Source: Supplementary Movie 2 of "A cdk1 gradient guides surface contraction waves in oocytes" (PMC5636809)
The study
The authors film live oocytes of the bat star Patiria miniata going through meiosis, when the cell surface undergoes large-scale shape changes called surface contraction waves. They combine imaging, inhibitors, mechanical perturbations and modelling to ask what produces these shape changes and how they are tied to the cell cycle and the cell axis.

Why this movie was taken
To see where a candidate force-producing motor is during meiosis I. The oocyte expresses the heavy chain of non-muscle myosin II fused to mEGFP (grey; brighter means more of the tagged protein); no inhibitor is mentioned. Maturation is induced with 1-methyladenine. It is a single confocal slice in an equatorial plane across the animal-vegetal axis; in these oocytes the nucleus starts off-centre, near the animal pole. One panel, frame 238 x 238 µm. The clock (mm:ss) runs from 00:00 to 60:00, about 15 s per frame; what time zero marks is not stated.

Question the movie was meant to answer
Where is myosin II in the oocyte during meiosis I, and does its distribution change over time or with cell shape?

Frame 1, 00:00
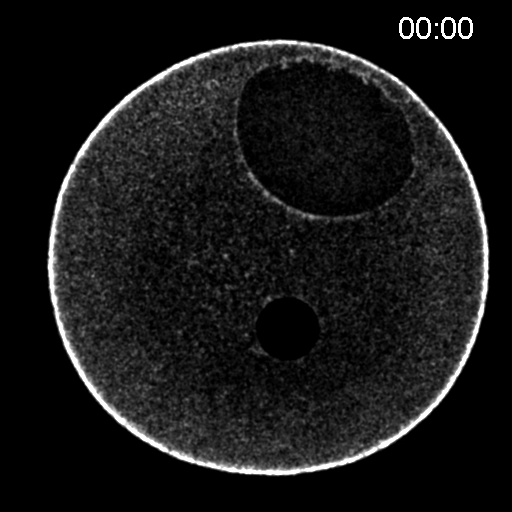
This immature bat star oocyte, roughly 207 µm across, is in prophase of meiosis I and still has its large nucleus, the germinal vesicle, lying off-centre beneath the animal pole. 1-methyladenine leads to activation of Cdk1–cyclin B, which breaks down the nuclear envelope and drives the meiotic divisions. Under the plasma membrane lies an actin cortex where myosin II, typically activated through Rho, can pull on filaments and generate tension. A travelling band of such tension could deform the whole cell, so the movie asks whether myosin is redistributed as the shape changes.

At present the cell is nearly round and myosin II heavy chain is concentrated in a thin, continuous cortical shell, at most slightly weaker over the nucleus, so the motor is already in place before any visible contraction. The shell is close to the top of the display range, which could hide a modest bias. A weaker pool fills the cytoplasm, and a faint rim outlines the nucleus. The nuclear interior remains dark, so the envelope still excludes the tagged protein. Its animal-facing side, however, is ruffled while the rest is smooth; in starfish such wrinkling often precedes envelope breakdown, so maturation has probably begun. The round, signal-free inclusion deeper in the cytoplasm is probably an oil droplet left by microinjection. Cortical abundance alone does not report motor activity.

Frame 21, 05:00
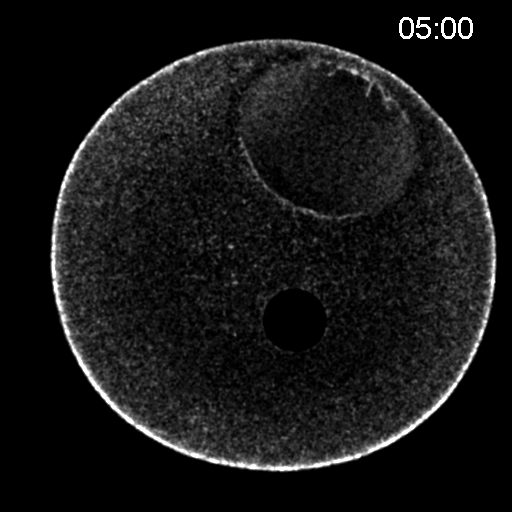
The germinal vesicle envelope has lost its barrier: the nucleus still excludes myosin II at 04:30, but from 04:45 tagged protein spreads inward from both flanks, and by 05:00 it has reached well into the nucleus. The rim has gone there, while its vegetal arc and animal-side folds persist, so breakdown is local first. The darker cytoplasm just outside the breached flanks probably reflects outflow of myosin-poor nucleoplasm, local depletion as myosin enters, or both. In other starfish oocytes, the envelope first weakens gradually and an Arp2/3-driven actin shell then ruptures the membranes (PMC7028370); actin is not labelled here.

The cortex changes earlier and more slowly. Cortical myosin II fades over several minutes, most clearly around the animal half, leaving the vegetal cortex brighter; uniform bleaching would not produce that polarity. Rising Cdk1–cyclin B may be restraining Ect2, a Rho activator, and so releasing myosin. The oocyte shortens by 2–3 µm along the animal–vegetal axis and widens by about as much, but no contraction band is visible.

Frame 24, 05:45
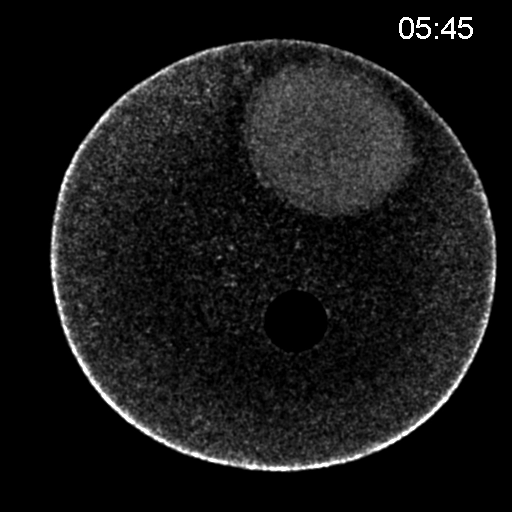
The germinal vesicle finishes breaking down within 45 s, as envelope loss spreads from the breached flanks. The vegetal arc of myosin-marked rim shortens from both ends, roughly 1 µm per second, is a short remnant by 05:30 and is nearly gone at 05:45. The animal-side folds lose their outline by 05:30. Tagged protein fills the centre last, as expected for diffusion inward from the edges.

The former nucleus now holds more myosin signal than the cytoplasm, probably because this unmixed region lacks yolk and organelles, leaving more volume for soluble protein. Binding to nuclear actin could contribute, but the even signal shows no filaments. The dark surround now encircles it, consistent with depletion, outflow or both.

Starfish nuclei accumulate Cdk1–cyclin B before breakdown, so its release here could create an animal-to-vegetal gradient. Cortical myosin remains weaker on the animal side, without a contraction band.

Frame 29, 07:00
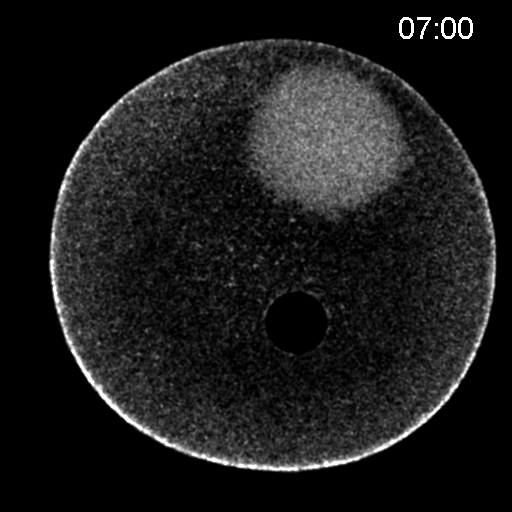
Myosin II keeps entering the former germinal vesicle after its envelope has gone: signal there rises steadily from 05:45 to 07:00, and the slightly dimmer centre fills in. About a minute is plausible for a large motor complex diffusing across some 80 µm. The protein now far exceeds the level in the yolky cytoplasm, still evenly and without filaments, which fits greater accessible volume, though weak binding to an unlabelled actin network remains possible. The surrounding dark zone persists, consistent with local depletion.

The nuclear region also loses its smooth outline and becomes slightly smaller, with a ragged border and small projections on its vegetal side. Without an envelope, cytoplasm and yolk probably begin interdigitating with nucleoplasm. In starfish, an actin network forms here to gather chromosomes, but this modest shrinkage does not demonstrate its contraction.

Cortical myosin remains weaker around the animal half than the vegetal half. The oocyte's outline is essentially unchanged, so no surface contraction wave has started.

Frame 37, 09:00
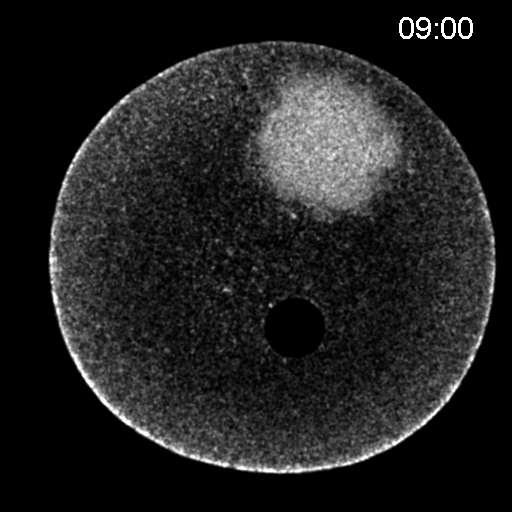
The former germinal vesicle is mixing with the surrounding yolky cytoplasm while myosin II still accumulates in it. Its signal rises further, although more slowly than just after breakdown, and stays even and without visible filaments. Its width falls only slightly, from roughly 65 to 60 µm, and its border becomes lobed and blurred, with notches and projections that change shape within tens of seconds. Cytoplasm and organelles are probably invading from the edges. Shrinkage alone need not concentrate a freely soluble protein, so continued entry or weak binding may contribute; a contracting actin network is possible but unlabelled.

The cortex keeps losing myosin II. The animal shell is now faint and patchy, and the flanks and vegetal shell have weakened too, while the vegetal cortex remains strongest. Surrounding cytoplasm brightens slightly, especially on the animal side, consistent with motor released from the cortex joining the soluble pool. High Cdk1 activity probably keeps cortical myosin low. The outline barely changes, and no contraction band appears.

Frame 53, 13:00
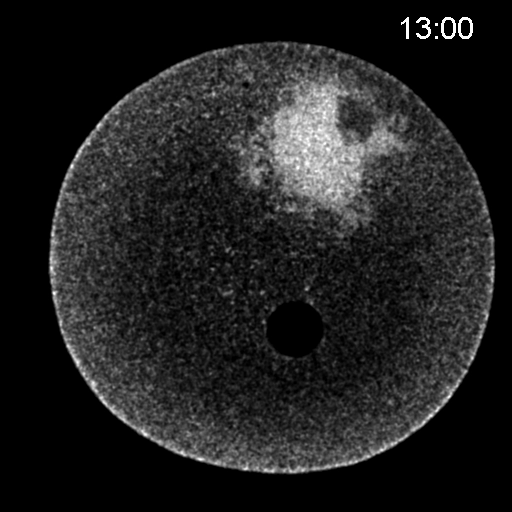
The former germinal vesicle is breaking up as yolky cytoplasm and myosin-rich nucleoplasm interpenetrate. The compact core narrows to roughly 45 µm but stays bright, while mottled patches of tagged protein spread beyond its earlier border on one flank and in a vegetal tongue. That outward spread favours mixing over contraction alone. A myosin-poor pocket appears within the animal-facing side at about 09:15–09:30 and grows to almost 20 µm across. Its signal resembles the nearby cytoplasm, not the empty oil droplet. It lies almost on the animal–vegetal axis, and a similar growing pocket appears in the same place in the authors' RhoA-reporter oocyte. In other work two microtubule asters form at the starfish animal pole and reach 30–40 µm inward (PMC6080919), so the pocket is probably organelle-rich cytoplasm gathered by an aster. A chance lobe of invading cytoplasm remains possible, since neither microtubules nor organelles are labelled.

Cortical myosin II continues to decline gradually. The vegetal shell now weakens clearly too, reducing the animal–vegetal difference, as would fit Cdk1–cyclin B activity reaching the whole cortex. Some bleaching is possible, but the nuclear core stays bright. The oocyte's outline hardly changes, so no contraction wave has begun.

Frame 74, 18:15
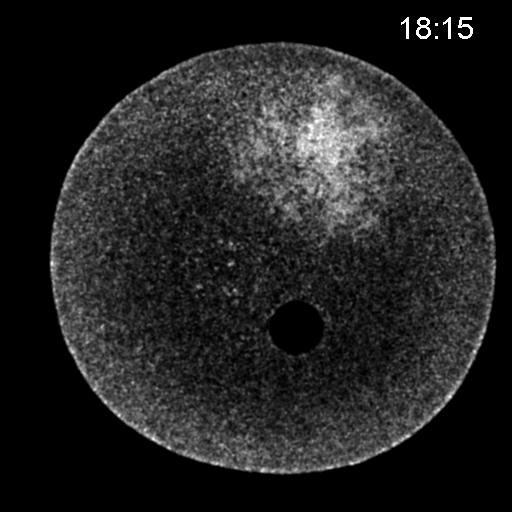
The yolky cytoplasm is breaking up what remains of the former germinal vesicle, and its myosin II is dispersing. The compact bright core dims and narrows from about 45 to 20 µm, while a grainy, weaker halo widens to about 80 µm, mostly toward one flank and the vegetal side. Spreading and dimming together argue against a contracting network holding the myosin. They fit yolk and organelles moving into an organelle-poor region, so that the volume open to soluble myosin evens out. Free diffusion alone would probably have erased the contrast sooner, so slow organelle mixing may set the pace. The myosin-poor pocket shrinks by 14:45 and has largely filled in by 17:30, as expected if an invading lobe mixes in, though it could also have left the optical plane.

Cortical myosin II stays low, with only a slight vegetal excess, and the outline is unchanged. This probably reflects a high-Cdk1 state in which cortical contractility is restrained; no contraction wave has begun.

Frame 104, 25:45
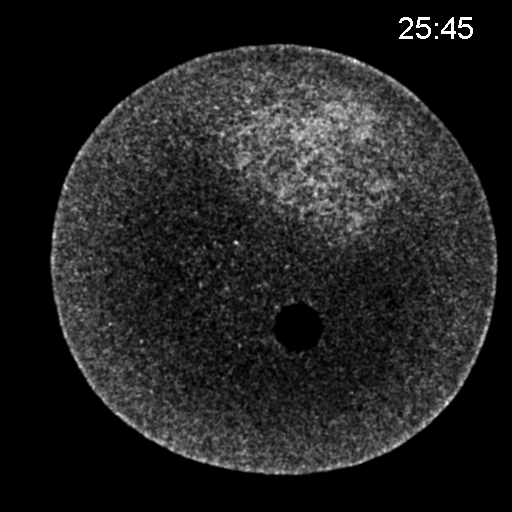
The animal cortex is the first to regain myosin II. From about 18:00 a short stretch beside the former germinal vesicle brightens slowly, and by 25:45 it forms an arc roughly 55 µm long that has caught up with the vegetal cortex. The subcortical cytoplasm there keeps the same signal and the rest of the shell stays level or fades, so this is local recruitment. It lies over the animal pole, where the unlabelled spindle is probably assembling, while high Cdk1 probably keeps myosin low elsewhere. The outline barely changes, and no band travels.

The mixing of nucleoplasm with yolky cytoplasm meanwhile slows and evens out. The compact myosin II core fades gradually and is no longer distinct by about 24:30, leaving one grainy patch roughly 70 µm wide that neither spreads much nor draws in, so a contracting network is not gathering this myosin. Its mesh of small dark spots fits yolk granules and organelles that exclude the protein. A contrast lasting 20 minutes after envelope breakdown suggests that this region still holds fewer organelles; soluble myosin alone should have equalised, although weak binding could also retain it.

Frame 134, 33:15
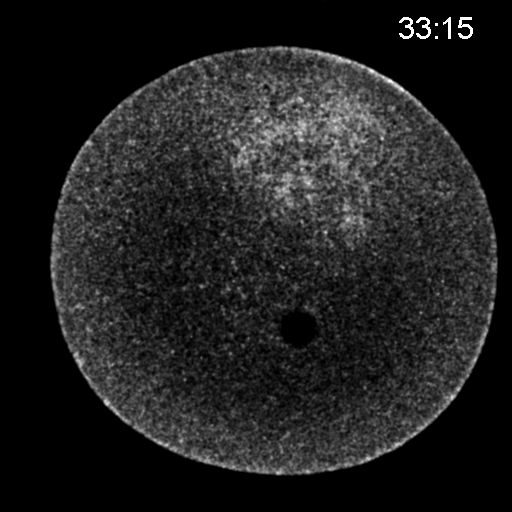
The animal cortex keeps reloading with myosin II along the arc beside the former germinal vesicle. The arc overtakes the vegetal shell at about 28:00–30:00 and by 33:15 is the strongest part of the cortex, reversing the earlier slight vegetal excess, while its length settles near 60 µm. The slow, local rise probably reflects regional recruitment near the unlabelled meiotic spindle, not cortex-wide release from Cdk1 inhibition. Whether Rho drives it is unclear: the authors' RhoA-reporter oocyte shows no such arc before its wave, so the activity may be too weak to detect there, or another route may hold myosin. The animal-side outline sinks by only about 1 µm, and no band travels from this arc, so it cannot be called a contraction wave.

The myosin-rich patch dims slightly and breaks into uneven lobes without drawing together, consistent with continued slow mixing of organelles into nucleoplasm. The oil droplet's cross-section shrinks from about 21 to 17 µm while the cell's hardly changes, so the droplet is probably drifting out of the optical plane. A small shift of the slice cannot be excluded, so some of the patch's change may reflect it.

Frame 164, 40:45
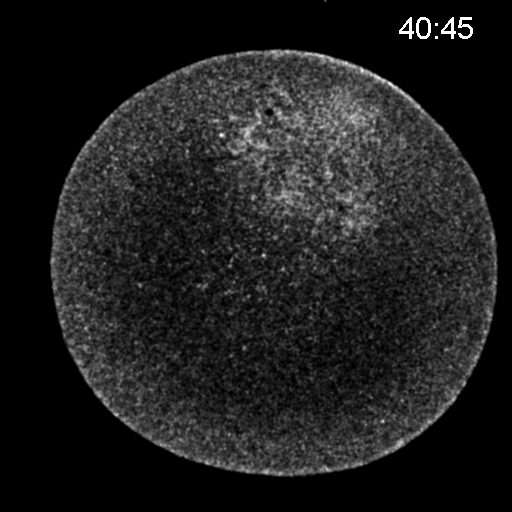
The animal cortex holds on to its local myosin II. The arc beside the former germinal vesicle lengthens only slightly, to roughly 65 µm, and its signal levels off, while the rest of the shell stays thin and weak. An enrichment that has lasted more than twenty minutes argues for sustained regional recruitment and against a brief Rho pulse, probably linked to the nearby unlabelled spindle. The arc does not travel toward the vegetal pole. The animal surface sinks by another 1–2 µm without a change in the oocyte's width or vegetal edge, so any added tension is local and small, and no contraction wave has begun. Release from Cdk1 inhibition across the cortex is probably still to come.

The myosin-rich patch stays in place and becomes coarser and more lobed, as expected if organelles still invade it slowly. A myosin-free spot about 4 µm wide, probably a vesicle or small droplet, appears within it by about 39:15. The oil droplet leaves the plane by 40:45, so some of this texture could reflect a slightly different slice.

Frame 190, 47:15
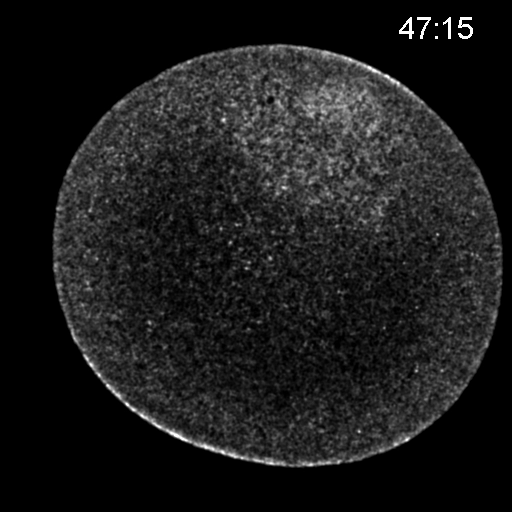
The oocyte is now reloading its vegetal cortex with myosin II, probably the start of the surface contraction wave. The vegetal shell is still thin at 44:00, begins to brighten at about 45:00–46:15, and by 47:15 carries a strong arc, 75 µm or more long, opposite the persistent animal arc. The membrane there flattens as the signal rises and the cell shortens by a few micrometres along this axis, partly masked by a small shift of the whole cell. Recruitment and flattening together suggest active cortical tension, though causality is not tested here.

In other work on these oocytes, Cdk1–cyclin B falls below the threshold for restraining Ect2 first at the vegetal side, where it is lowest, allowing Rho to recruit and activate myosin. This onset fits that model, but neither Cdk1 nor Rho is labelled, and the arc has not clearly travelled yet. The animal arc, present well beforehand, probably has separate, spindle-linked control.

The nucleoplasmic patch becomes finer and more even as mixing continues.

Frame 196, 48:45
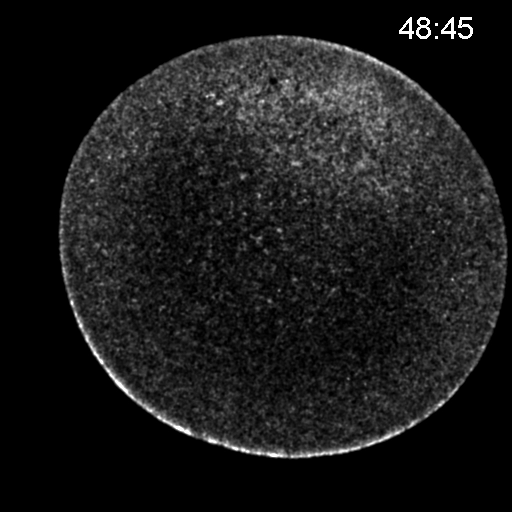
The oocyte's vegetal myosin II arc is now spreading, as expected for an early surface contraction wave. Its edges climb both flanks by roughly 55–65 µm in 90 s, about 0.6–0.7 µm per second, as adjoining cortex brightens, so the loaded cap is now close to 200 µm long. The vegetal pole stays loaded, so this is a widening cap, not yet a separate travelling band. Local recruitment along a moving Cdk1-inactivation front, acting through Ect2 and Rho, would fit; cortical flow could redistribute some motor but would not easily explain spread in both directions away from the pole.

The cytoplasm also moves toward the animal side: the small dark vesicle, central granules and nucleoplasmic patch advance several micrometres beyond the whole-cell shift. Vegetal tension is probably pushing cytoplasm away, as in other work linking flows in these oocytes to cortical contraction (PMC6264906). The cell is shortest along the animal–vegetal axis at about 47:45 and has since regained about 1 µm, and the vegetal membrane looks somewhat rounder, so flattening there is already easing. The animal arc persists, separated from the vegetal cap by weakly labelled flanks.

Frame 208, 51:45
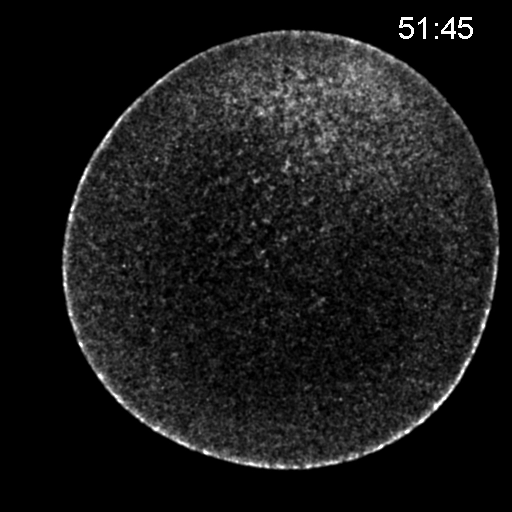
The oocyte's surface contraction wave is now crossing the equator, and it squeezes the whole cell. The myosin II cap turns into a front that climbs both flanks by roughly 90 µm in three minutes, about 0.5 µm per second, while the vegetal pole dims after about 50:00 but keeps roughly half of its gain. In cross-section the two flank arcs are probably one ring. Loading ahead and partial loss behind fit a transient Rho pulse following falling Cdk1–cyclin B, as the authors' RhoA-reporter oocyte shows; neither is labelled here.

The contour changes with the band. The newly loaded flanks straighten and the equatorial width falls by about 10 µm, while the cell lengthens by about 10 µm along the animal–vegetal axis and the vegetal end rounds out again, as expected if tension now acts around the waist. Cytoplasm turns round in this interval. Granules in the vegetal half stop moving toward the animal pole at about 49:30, the centre by 50:30, and the region near the dark vesicle last, at about 51:15–51:30. By 51:45 the axial cytoplasm flows vegetally. In between, flow diverges from the equator toward both poles, as reported in other oocytes (PMC6264906).

The older animal arc dims by about half between 48:00 and 51:00, before the band arrives, which suggests separate control.

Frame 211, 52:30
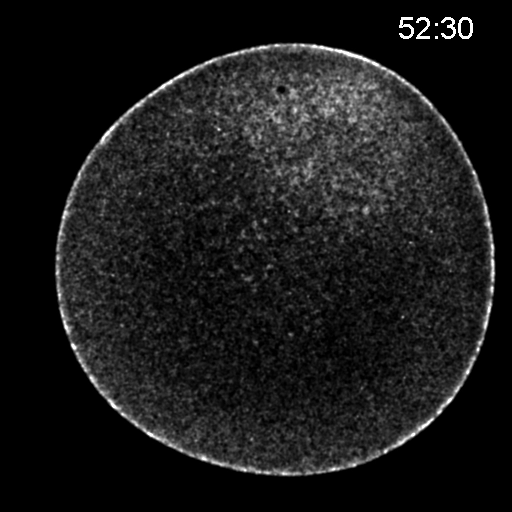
The oocyte's contraction wave is now reaching the animal pole, and the tension shifts from the waist to the animal surface. Myosin II loads steadily onto the animal cortex over 45 s, most strongly beside the former germinal vesicle, where the older arc had faded. The flank between is less strongly labelled, so a late-arriving Rho front and renewed local, spindle-linked recruitment could both contribute. Some myosin remains on the vegetal flanks, so the band's rear is still broad.

The animal-side shoulder straightens further, and the shape change reverses: the cell shortens by about 3 µm along the animal–vegetal axis while widening by about 4 µm. The vegetal flow strengthens, carrying the dark vesicle and myosin-rich nucleoplasm roughly 3–6 µm toward the vegetal side, beyond the whole-cell shift. This is expected if the tense region moves onto the animal cortex and squeezes cytoplasm toward the relaxing side. Pressure is not measured.

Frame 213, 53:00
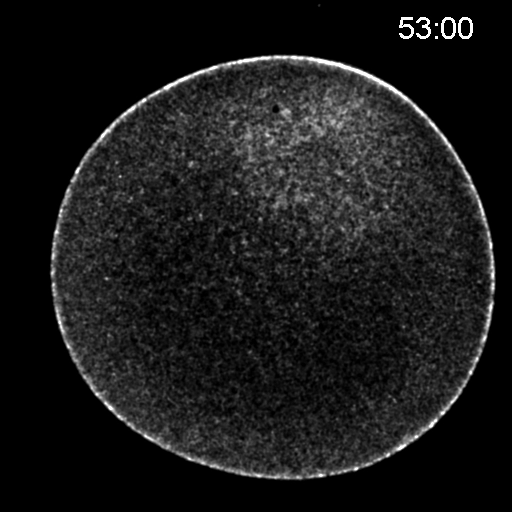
The oocyte's contraction wave is now converging on the animal pole. Myosin II brightens there in two successive steps and fills in across the pole, so the earlier gap closes into a continuous cap well over 100 µm long, strongest beside the former germinal vesicle. The smooth cap probably combines the closing Rho front with local, spindle-linked recruitment. Much of the vegetal and flank cortex keeps a weaker, beaded signal, so motor loss behind the front remains incomplete.

Tension here now deforms the cell faster: it shortens by another 4 µm or so along the animal–vegetal axis and widens by 2–3 µm, with the animal surface sinking far more than the vegetal edge moves. The pinched animal-side shoulder becomes less angular as neighbouring cortex loads. The dark vesicle and nucleoplasmic patch move about 6 µm vegetally relative to the cell, roughly 0.2 µm per second, sustaining the reversed flow. Displacement of cytoplasm by a contracting animal cortex would explain this, although pressure is not measured.

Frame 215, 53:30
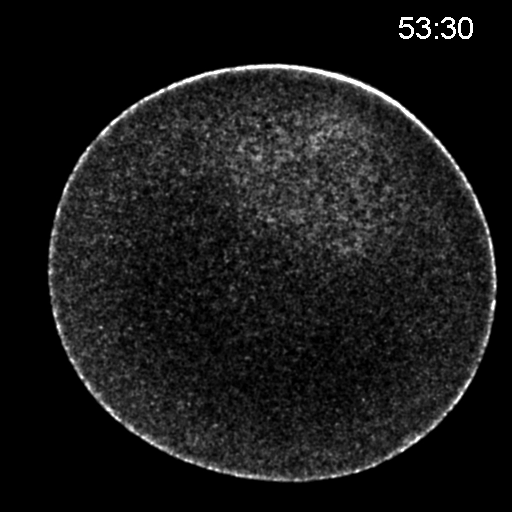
The oocyte's contraction wave is closing on its animal pole. Myosin II rises further beside the former germinal vesicle, giving a smooth, intense cap somewhat over 100 µm long around the end of the animal–vegetal axis, opposite the place where the wave began. The cortex farther round, past the opposite shoulder, has stopped gaining and looks more beaded, so the front has no unloaded cortex left ahead of it. The strongest part of the cap coincides with the stretch that recruited myosin earlier, which probably overlies the unlabelled spindle. A late Rho front, local spindle-linked recruitment, or both could produce this.

Tension continues to deform the cell: it shortens by almost another 4 µm along the animal–vegetal axis and widens by about 2 µm, again mostly because the animal surface sinks. The opposite shoulder rounds out, as expected if its cortex is relaxing. The nucleoplasmic patch moves about 5 µm vegetally relative to the cell, and the dark vesicle moves with it until 53:15, then probably leaves the optical plane. At a little under 0.2 µm per second, the vegetal flow persists without accelerating. No polar body has begun to bulge in this slice.

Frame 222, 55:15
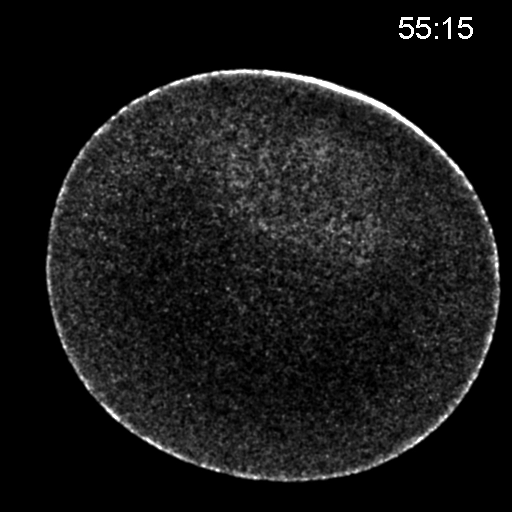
The oocyte's contraction wave has converged on one cortical cap over the animal pole, beside the former germinal vesicle, where myosin II is still concentrating. The arc thickens, most strongly over its central 60–70 µm, while the opposite shoulder stays thin and beaded; its brightness has reached the display limit, so thickening is the safer sign. Continued Rho-driven recruitment, compaction of a contracting cortex, or both could explain this.

The cortex under the arc sinks by roughly 5 µm and becomes nearly straight, mostly before about 54:45, while the flanks bulge by 1–2 µm. This fits local tension displacing cytoplasm, with the flattening centred on the arc. The nucleoplasmic patch moves several micrometres more vegetally, slower than before, so the flow is easing.

A myosin-poor layer about 10 µm deep becomes clearer beneath the arc. Displaced nucleoplasm could have left it behind, or the cortex could be depleting nearby motor. The authors' RhoA-reporter oocyte shows a similar dark zone there with a different probe, so spindle or organelle-rich cytoplasm that excludes soluble proteins is also plausible. No polar body bulges in this slice.

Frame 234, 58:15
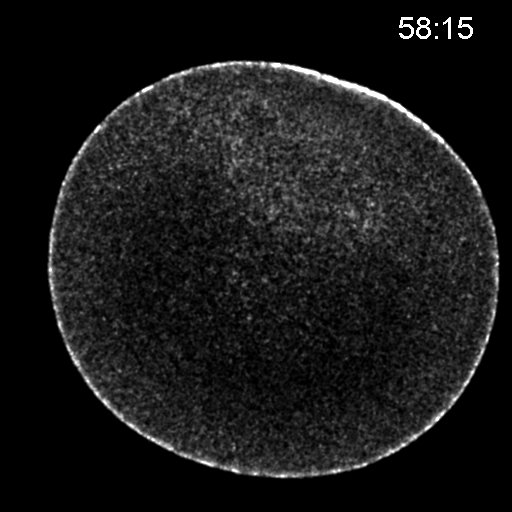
The oocyte's contraction wave is subsiding, and its strong myosin II is retreating to a smaller animal cortical patch. The thick arc persists to about 56:45, then its margins thin, leaving the strongest signal over roughly 40–60 µm by 58:15. Loss from the edges fits Rho activity ending behind the wave, as in the authors' RhoA-reporter oocyte, where the animal cap also narrows; the remaining core may be sustained by the unlabelled spindle. The rest of the shell keeps a weaker, beaded signal.

The cell recovers a little of its shape: it lengthens by 1–2 µm along the animal–vegetal axis and narrows by about 1 µm. The nucleoplasmic patch moves back toward the animal pole by roughly 5 µm relative to the cell, as expected if falling tension lets displaced cytoplasm return. The myosin-poor layer beneath the arc partly fills in, so returning cytoplasm probably replaces it, favouring a transient layer over a lasting structure.

The cortex under the remaining arc stays nearly straight beside a more angular shoulder, suggesting persistent local tension. No clear bulge is visible.

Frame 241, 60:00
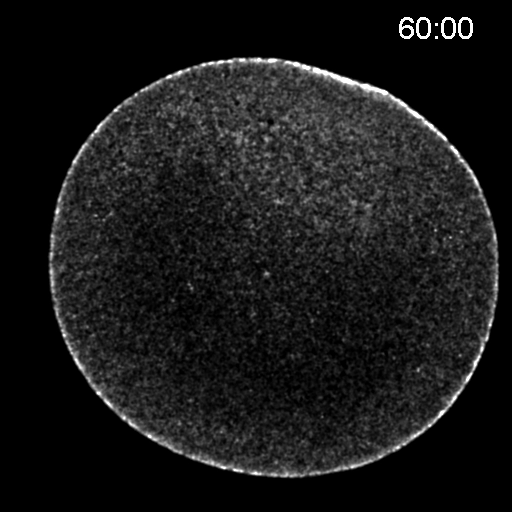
The oocyte's contraction wave is nearly over, with myosin II still held on one animal cortical patch. The arc thins further, mainly at its flanks, leaving the strongest signal over about 40 µm; the remaining shell stays weakly labelled and beaded. The cell regains only about another 1 µm of animal–vegetal length, remaining some 7 µm shorter than before the wave, with little change in width. The nucleoplasmic patch keeps moving back by about 3 µm relative to the cell, no slower than before, and the myosin-poor layer keeps filling in, so cytoplasmic return continues.

The cortex under the arc rises with the rest of the animal surface, but stays straight to slightly dished beside a sharper shoulder. Locally retained tension, probably spindle-linked, would explain this. No polar body appears in this slice by 60:00. In the authors' overview movie the polar body emerges before the animal pole flattens, so here it probably lies outside the plane, although failure cannot be excluded.

Overall, cortical myosin II is not static: it falls after envelope breakdown, then sweeps from vegetal to animal cortex with the shape change. That supports it as a candidate motor, but does not prove it drives the wave.

